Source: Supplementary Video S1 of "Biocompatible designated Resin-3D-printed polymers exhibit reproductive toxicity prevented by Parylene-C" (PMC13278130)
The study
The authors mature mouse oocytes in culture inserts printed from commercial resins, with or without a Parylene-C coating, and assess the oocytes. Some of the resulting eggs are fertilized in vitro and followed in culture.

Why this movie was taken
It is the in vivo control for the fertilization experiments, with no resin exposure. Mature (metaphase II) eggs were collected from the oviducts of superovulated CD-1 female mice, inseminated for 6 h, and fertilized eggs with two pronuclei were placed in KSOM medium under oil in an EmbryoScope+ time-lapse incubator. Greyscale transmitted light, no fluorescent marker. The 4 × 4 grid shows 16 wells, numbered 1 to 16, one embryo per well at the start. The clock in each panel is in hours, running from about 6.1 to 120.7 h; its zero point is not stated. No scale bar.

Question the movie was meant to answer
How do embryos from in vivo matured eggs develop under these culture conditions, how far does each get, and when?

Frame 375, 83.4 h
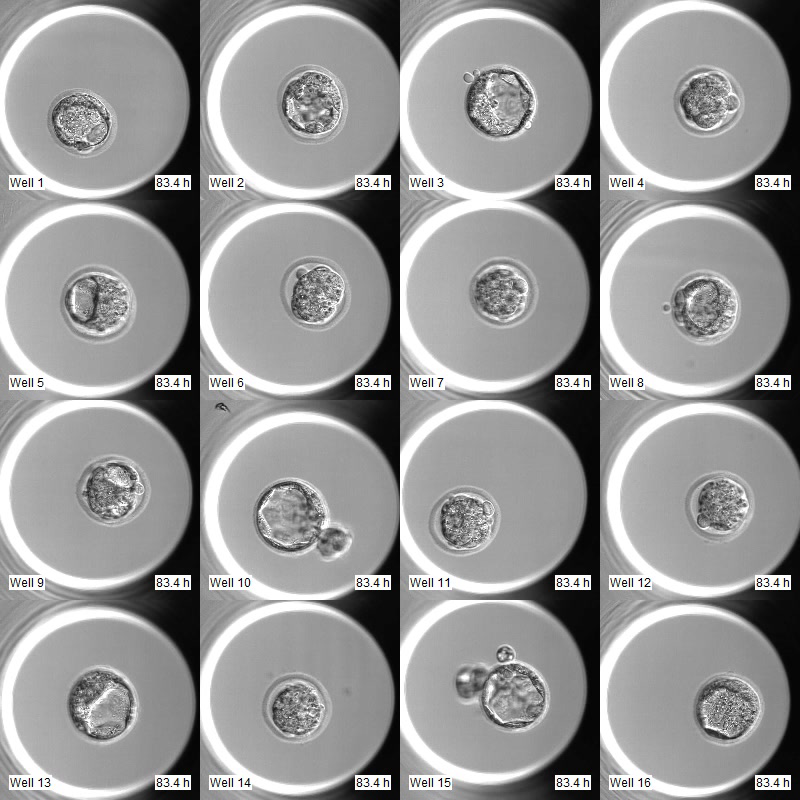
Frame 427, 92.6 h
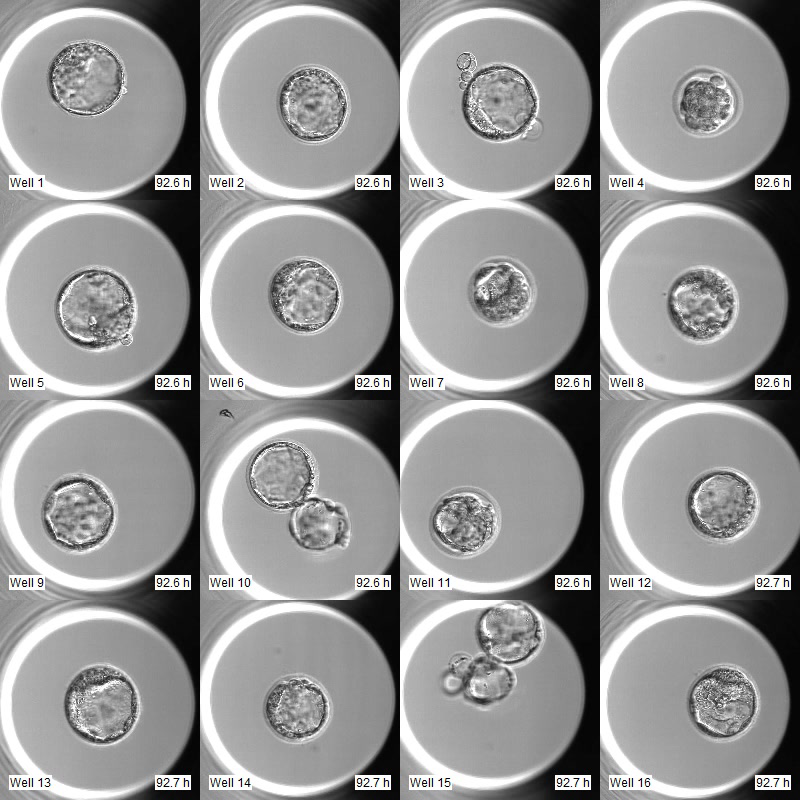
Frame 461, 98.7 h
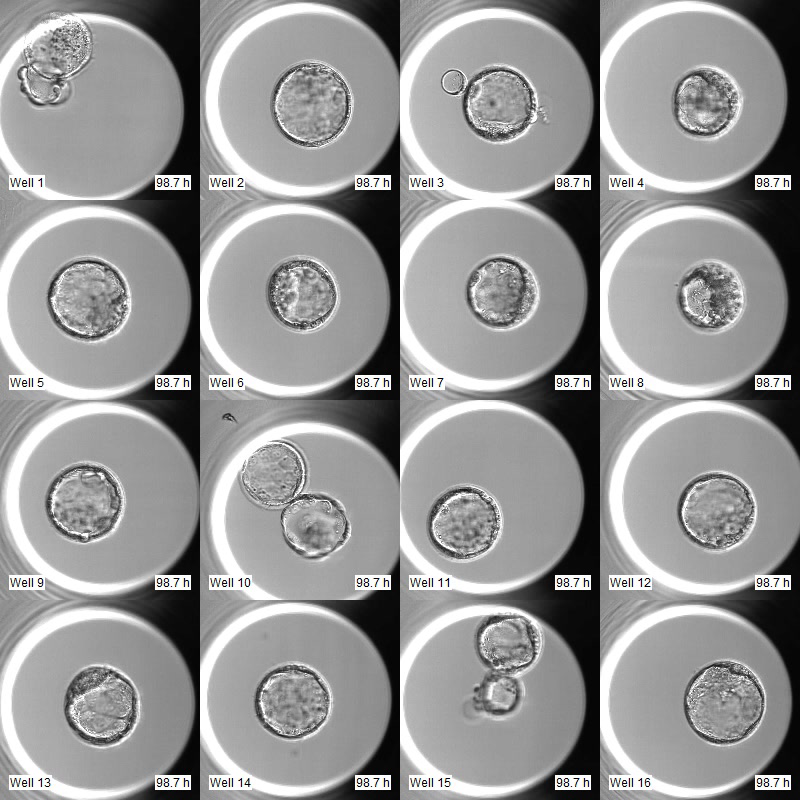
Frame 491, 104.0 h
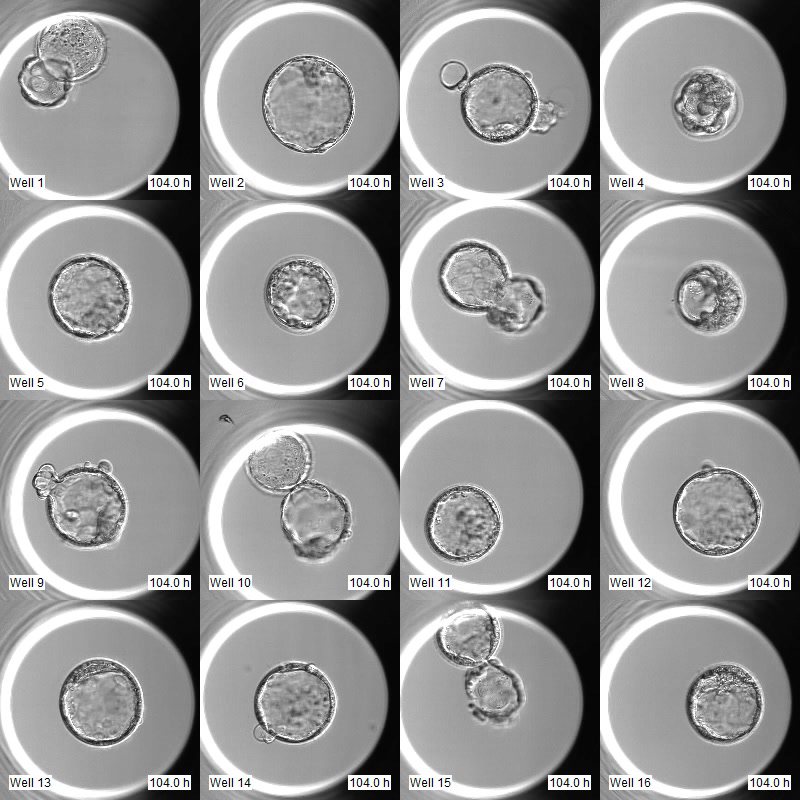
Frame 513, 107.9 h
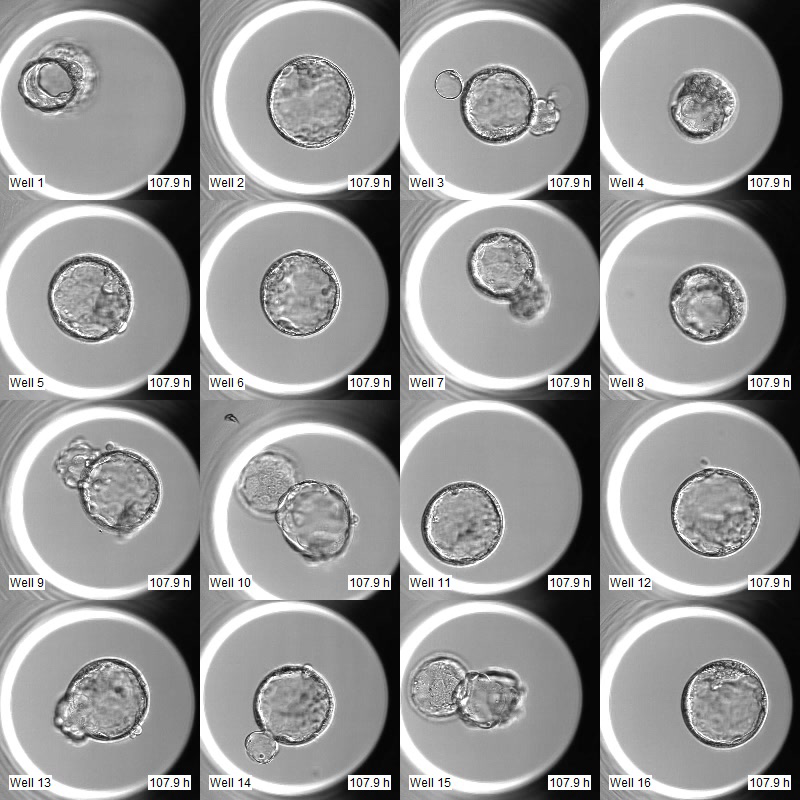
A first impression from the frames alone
Exit geometry changes with embryo age: narrow-necked hernias come first, broad lobes only after about 107 h and close together despite scattered cavitation. Seen: before about 104 h, exits are vesicles or necked sacs (well 10 at 77 h, 15 at 79 h, 1 at 93 h, 7 at 102 h). The first broad lobe is in well 13 at 107.2 h. Broad exits follow in 16 (110.0 h), 2 (111.6 h), 11 (112.5 h), 12 (112 to 114.6 h), and 8 and 6 (about 116 h). These embryos cavitated anywhere from about 77 to 88 h, and four of them leave the zona within about 1.6 h (118.7 to 120.3 h). Established: mouse hatching uses both cavity pressure and zona-lysing proteases. Inference: a slow, age-dependent softening of the zona, perhaps by secreted enzymes or in the medium, may set when a wide tear is possible, while early exits squeeze through an unsoftened zona. Caveats: the record ends at 120.7 h, so later exits are missing, and 16 embryos is a small sample.

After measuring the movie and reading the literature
Wide zona exits track swelling, not clearly age
In 15 control mouse embryos almost every first leak through the shell was tiny at any age, and the later large bulges were wider in embryos that had swollen more, with no separate effect of age detected.

The tests that went against the finding come first. The first reader compared early vesicles with late lobes. When every control embryo is read at its first breach, only 2 of 15 openings exceed 20 px, and 4 of the 6 first breaches after 104 h are as small as most early ones. At that stage neither age (rho 0.35) nor body diameter (0.37) predicts width. The tests that would establish softening (stiffness, protease inhibition, medium exchange) cannot be run on a movie.

What is seen is a real order of lobes. Seven embryos first breach at 77-103 h and, except well 1, have narrow necks; eight make larger lobes at 107-116 h. Well 1 is already half as wide as its body at 94.6 h, and the necks of wells 3, 7 and 14 widen later. Scattered cavitation does not isolate age, because hours since cavitation (5-17 versus 25-38) and diameter (57-73 versus 80-92 px) divide the groups just as cleanly.

For the sizeable protrusion, diameter is the better predictor. With hand-read necks in 15 embryos, the partial correlation is 0.63 (0.20 to 0.88) for diameter given age and 0.19 (-0.38 to 0.65) for age given diameter; 14 stage-matched lobes and 25 exits from three movies agree. Movies 2 and 3 supply the key cases: 2 of 5 late exits there, in 63 and 66 px embryos, are narrow at 112-113 h. Those ten exits alone are inconclusive, come from in vitro matured eggs, and all necks were read unblinded.

The best reading is that small leaks can occur at almost any time, and that an embryo which has stretched its shell further makes a wider exit. Cause is untested; about 50%. A simple venting account is only partly right: wells 10, 15 and 7 stopped swelling after breach, but 5, 12 and 3 went on. Time since cavitation remains open within the control movie, and an age contribution is not excluded. Clustered departures are unremarkable (8% of shuffles), and no common panel jump appears at 107-112 h.

The source paper, in the text and Figure S3 examined, does not report exit shape; Figure 5 could not be opened. The nearest paper, PMC5911372, already describes slow hatching through a gap, sudden bursting after expansion, and drilled embryos that leak first and burst elsewhere. '8' and 'U' hatching are defined in PMC4682972 and PMC5383253. Only the graded link with diameter may be added. Interest is low to modest.

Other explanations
1. Age-dependent softening by enzyme or medium. For: no wide lobe before 107 h except well 1; some necks widen late. Against: 2 of 5 late exits in movies 2-3 are narrow; 4 of 6 first breaches after 104 h in the control movie are small; no age effect detected given diameter, though the interval (-0.38 to 0.65) allows a substantial one. About 15%. Needed tests (indentation, protease inhibitor, medium exchange) cannot be run here.

2. Time since cavitation. For: separates the control groups perfectly and correlates with age at 0.89, so it cannot be told apart within that movie. Against: movie 2 w16 makes a 45 px neck only about 14-19 h after cavitating. Not tested formally in movies 2-3. About 15%.

3. Stage and selection: leaks are small at all ages and only embryos that have not committed to a narrow exit remain to burst late. For: 13 of 15 first breaches are under 20 px; vesicle precedes lobe in wells 5, 12, 13, 2, 6. It explains much of the apparent early/late contrast and may operate together with stretch. About 17% as the whole cause.

4. Disturbance or imaging artefact at 107-112 h. For: no log to exclude it. Against: lobes spread over 8 h and no common panel jump. About 3%.

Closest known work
PMC5911372 (opened in passages) is nearest. Fertilized embryos start hatching at about 72 h from presumed sperm gaps, widen the gap, form dumb-bells and take about 42 h; parthenogenetic embryos keep expanding after 96 h and burst out in about 6 h. Embryos with a 5 µm drilled hole leak there slightly, keep expanding and burst from another place. Same: leak first, expansion, later burst, and widening necks. Control well 13 looks the same (vesicle one side, lobe elsewhere). Differs: it contrasts embryo types and concludes zona integrity is not the main reason. Left as possibly new: a graded link between body diameter and lobe neck width among fertilized siblings.

PMC4682972 (opened in passages): '8' (<25 µm) and 'U' (>25 µm) hatching; '8' commoner after culture (24.4% and 20.4% versus 0.8%). No width-against-age or diameter analysis in passages read.

PMC5383253 (opened in passages): time-lapse of the two modes in KSOM; says openings can increase past 25 µm and suggests zona hardening as a cause of '8'. No diameter relation in passages read; multiple small openings were excluded.

PMC7015891, PMC3606362: search listings only.

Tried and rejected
Rejected methods: texture segmentation, first dark-ring segmentation, rim phase correlation (missed visible moves); replaced in checks. Automatic chords fail or overestimate when lobes overlap, defocus or touch the rim (wells 9, 11, 15; late wells 12, 8), so the mixed set of a check was replaced by hand values in a check.

Rejected ideas: a clean two-class split; width at first breach rising with age or diameter in the control movie; venting as a general rule; unusual clustering of departures.

